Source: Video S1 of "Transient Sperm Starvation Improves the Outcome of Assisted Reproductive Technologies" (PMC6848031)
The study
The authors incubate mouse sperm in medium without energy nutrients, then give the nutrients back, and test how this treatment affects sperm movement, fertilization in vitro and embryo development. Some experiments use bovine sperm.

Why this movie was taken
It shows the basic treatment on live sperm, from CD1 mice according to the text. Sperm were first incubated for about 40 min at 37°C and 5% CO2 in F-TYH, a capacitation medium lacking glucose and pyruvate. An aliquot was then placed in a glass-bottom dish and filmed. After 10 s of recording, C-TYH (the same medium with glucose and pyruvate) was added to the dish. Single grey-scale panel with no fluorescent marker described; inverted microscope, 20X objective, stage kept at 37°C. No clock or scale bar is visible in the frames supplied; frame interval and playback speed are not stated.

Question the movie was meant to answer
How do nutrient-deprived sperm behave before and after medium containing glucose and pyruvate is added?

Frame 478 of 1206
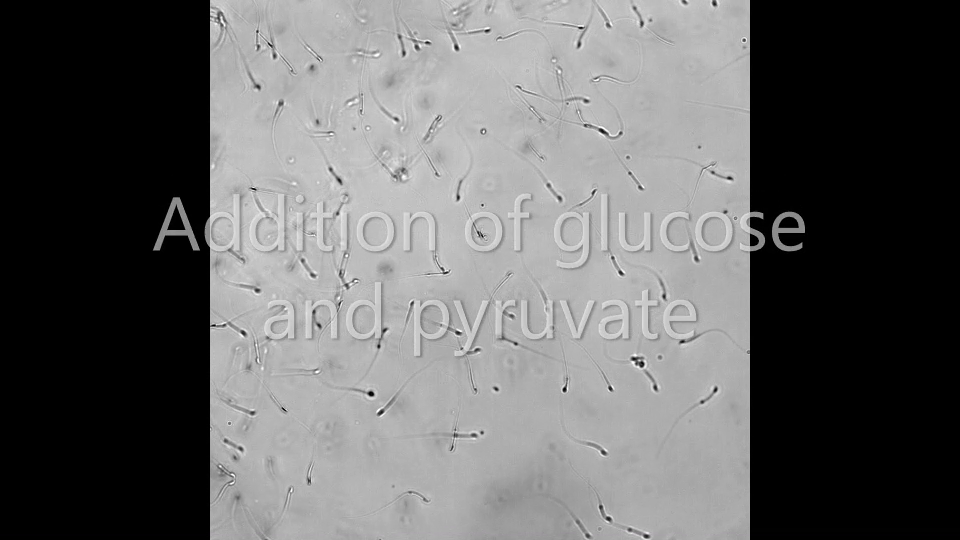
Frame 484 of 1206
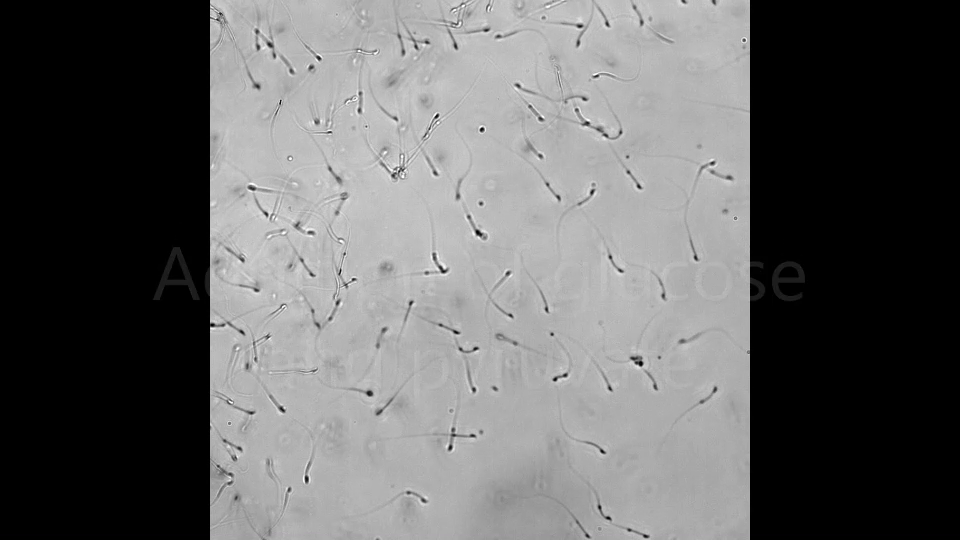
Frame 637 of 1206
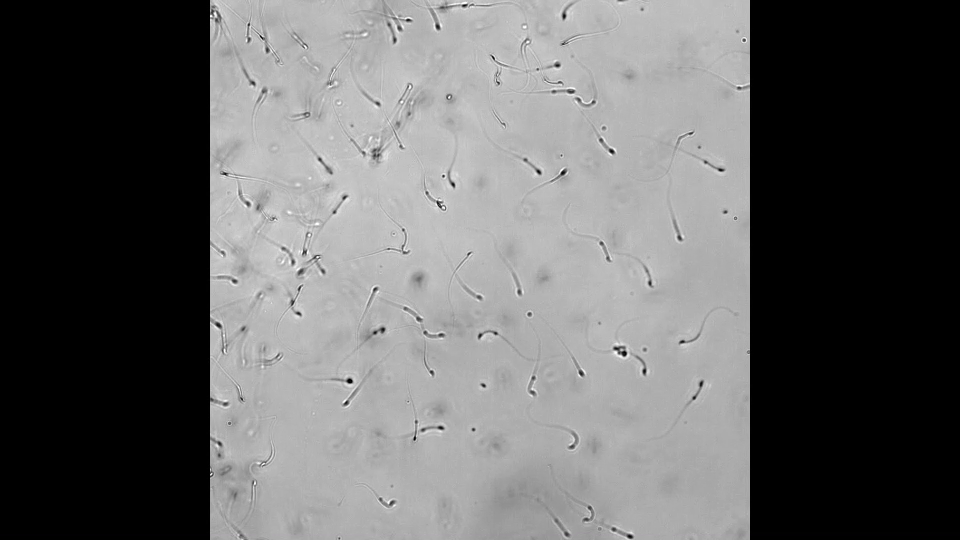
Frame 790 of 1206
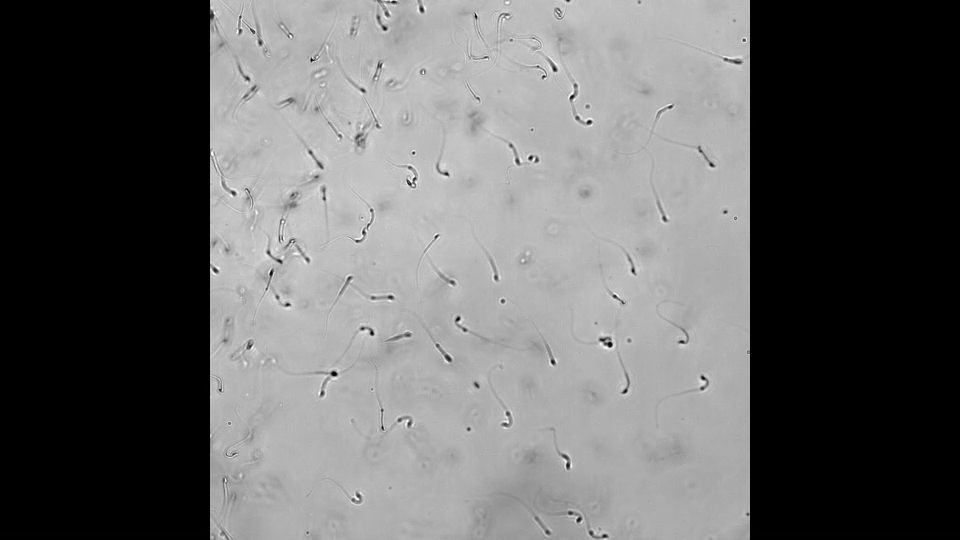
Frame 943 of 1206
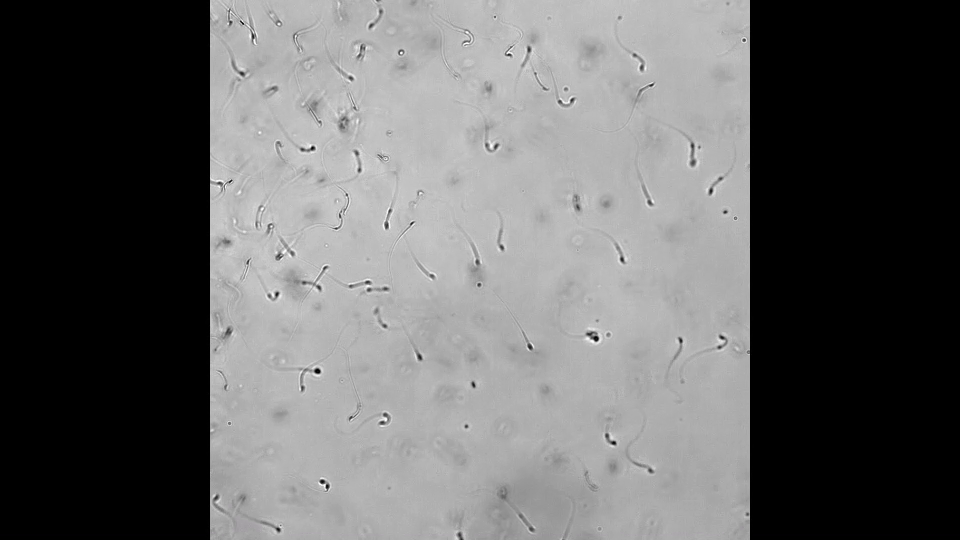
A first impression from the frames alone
Restart may follow an ordered sequence: still, one-sided hook near the head, alternating hooks, then swimming. Several cells first show a sharp bend near the head while the visible tail behind stays nearly straight. One close-up cell looks hooked at every sample from about 637 to 860. Travelling cells with alternating bends become common only later. From established knowledge the midpiece holds the mitochondria and the principal piece the glycolytic enzymes. A proximal start could therefore mean (inference) that mitochondrial ATP from pyruvate returns first, or that calcium-biased dynein activity precedes oscillation. Proximal bends are also easiest to see at this magnification.

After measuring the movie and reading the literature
Refed sperm restart haltingly, stalling with necks bent
When starved mouse sperm are given glucose and pyruvate again, 9 of 16 cells followed in one movie stalled for many frames with the part of the tail next to the head curled into a hook, often after a few slow bends and usually before beating properly.

The movie has no mock addition, no fed control and no ATP or calcium signal, so it can show how refed sperm restart but not why. The first reader proposed a fixed order: still, one-sided hook near the head, alternating hooks, swimming. The hook is real; the fixed order is not.

Of 16 sperm followed after refeeding, 9 stall with the tail next to the head strongly curled. The cell the reader singled out stays hooked on one side from frame 634 to 895, another from 733 to 856. Three more bend mildly, one leaves without a clear stall, and three never move and stay unhooked. In the four cells traced, held curvature is strongest in the first ~24 px, probably the midpiece. Across the field, sharply bent necks rise from 15% before and 14% soon after addition to 39% at 800-860, while motion climbs from 0.1-0.35% to about 3% of pixels.

Several results limit this. Some necks look bent before nutrients, partly because cells cross. The bent share only falls to 28% at the end, so bending alone does not mark a stall. One cell (20) holds a mild bend and is not seen to restart. Only two of the nine (3, 9) show the full proposed order; five (1, 4, 6, 8, 10) bend the opposite way before stalling, including the showcase cell. In the two cells where stillness and tail were both traced, the first large bend arises near the head and moves tailward, though one overlaps a focus change. The earliest restarts are hidden by fluid addition, caption and refocusing.

A reasonable account, inferred, is that bend formation returns before reliable bend reversal. In Ciona sperm restarted with caged ATP, first bends form at the base and the reverse bend can fail separately; one-sided dynein activity gives fish-hook arrest. The mitochondria-first idea is untested and weakly supported: both fuels arrive together, a basal start needs no mitochondria in those sperm, and glucose rather than pyruvate restores hyperactivation. Strong proximal bending is also normal in hyperactivated mouse sperm, and sticking by the head is common.

The source paper says only that motility returned, and Figure 1 plots CASA endpoints. The papers searched gave no description of these stalls during refeeding, but every ingredient is known: a new case of a known kind. High-speed film of refed and mock-diluted sperm, with single nutrients and a calcium indicator, would decide it.

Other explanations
1. Mitochondrial ATP returning first in the midpiece. For: the held bend roughly matches the midpiece. Against: glucose and pyruvate arrive together; first bends also form at the base in demembranated Ciona sperm given ATP; glucose but not pyruvate restores hyperactivation after 1 h, though that does not time the first bend. 0.1, untested here.
2. Ordinary hyperactivated waveform, slowed. Extreme proximal curvature is characteristic of hyperactivated mouse sperm and the cells are in capacitation medium. Explains the shape and the late persistence of bent necks, not holds of over 100 frames. 0.2.
3. Head sticking to glass. Mouse sperm often tether by the head and most followed cells share the stage drift. Against: the 3 never-moving cells (11, 12, 15) stay unhooked. Cell 20, stuck and mildly bent without restarting, fits this rival. 0.15.
4. Mechanical effect of adding medium (flow, dilution, stirring). No mock addition, so not excluded; many holds begin more than 200 frames after addition. Overlaps with the above.
5. Focus change: overlaps cell 3's onset (about 595-620) but not those at about 742 (cells 9, 10) or 880 (cell 17). Below 0.05.
6. Aliasing from reading every third frame: a beat giving a constant pose over 40-87 successive samples is implausible. Below 0.03.

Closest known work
Nearest: PMC10061002 (opened in passages). Ciona sperm restarted by caged ATP form the first bend at the base, which propagates; its direction depends on calcium and reversal can fail separately. Differs: ascidian, demembranated, no refeeding. Left as new: seeing long stalls with the proximal tail bent in intact mouse sperm after refeeding, in 9 of 16 cells of one movie.
PMC8048621 (opened in passages): fish-hook shape from one-sided dynein activity and calcium arrest; different trigger.
PMC4354980 (opened in passages): extreme proximal curvature in hyperactivated mouse sperm; tethering by the head. No restart.
PMC10466171 (opened in passages): same starvation-recovery treatment; glucose but not pyruvate restores hyperactivation. No restart waveform in passages read.
PMC11560130 (opened in passages): calcium-driven midpiece change with motility cessation after acrosomal exocytosis; opposite direction.
PMC6848031: source paper.

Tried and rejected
Registration including the black borders locked onto the frame edge; redone inside the image. A first tail tracer produced no output; a faster one worked. Automatic angles for cells 10, 15, 16, 17 and 20 merged with neighbours in places, so their automatic angles are not used to claim holds; 10, 17 and 20 were judged from strips. The cell-1 trace has gaps before 500 and after 890. Early distal curvature in cells 9 and 2 is unreliable (tracer turned back or changed tail). Half-maximum edges of the curved zone varied widely (12-38 px), so no sharp boundary at the midpiece end is claimed. Counting pre-addition moving spots picked up flicker and head jitter. The claim that cells which never restart stay unbent was narrowed after cell 20. Bend direction relative to the head hook cannot be read. Seconds are not quoted: frame rate and playback speed are not given.

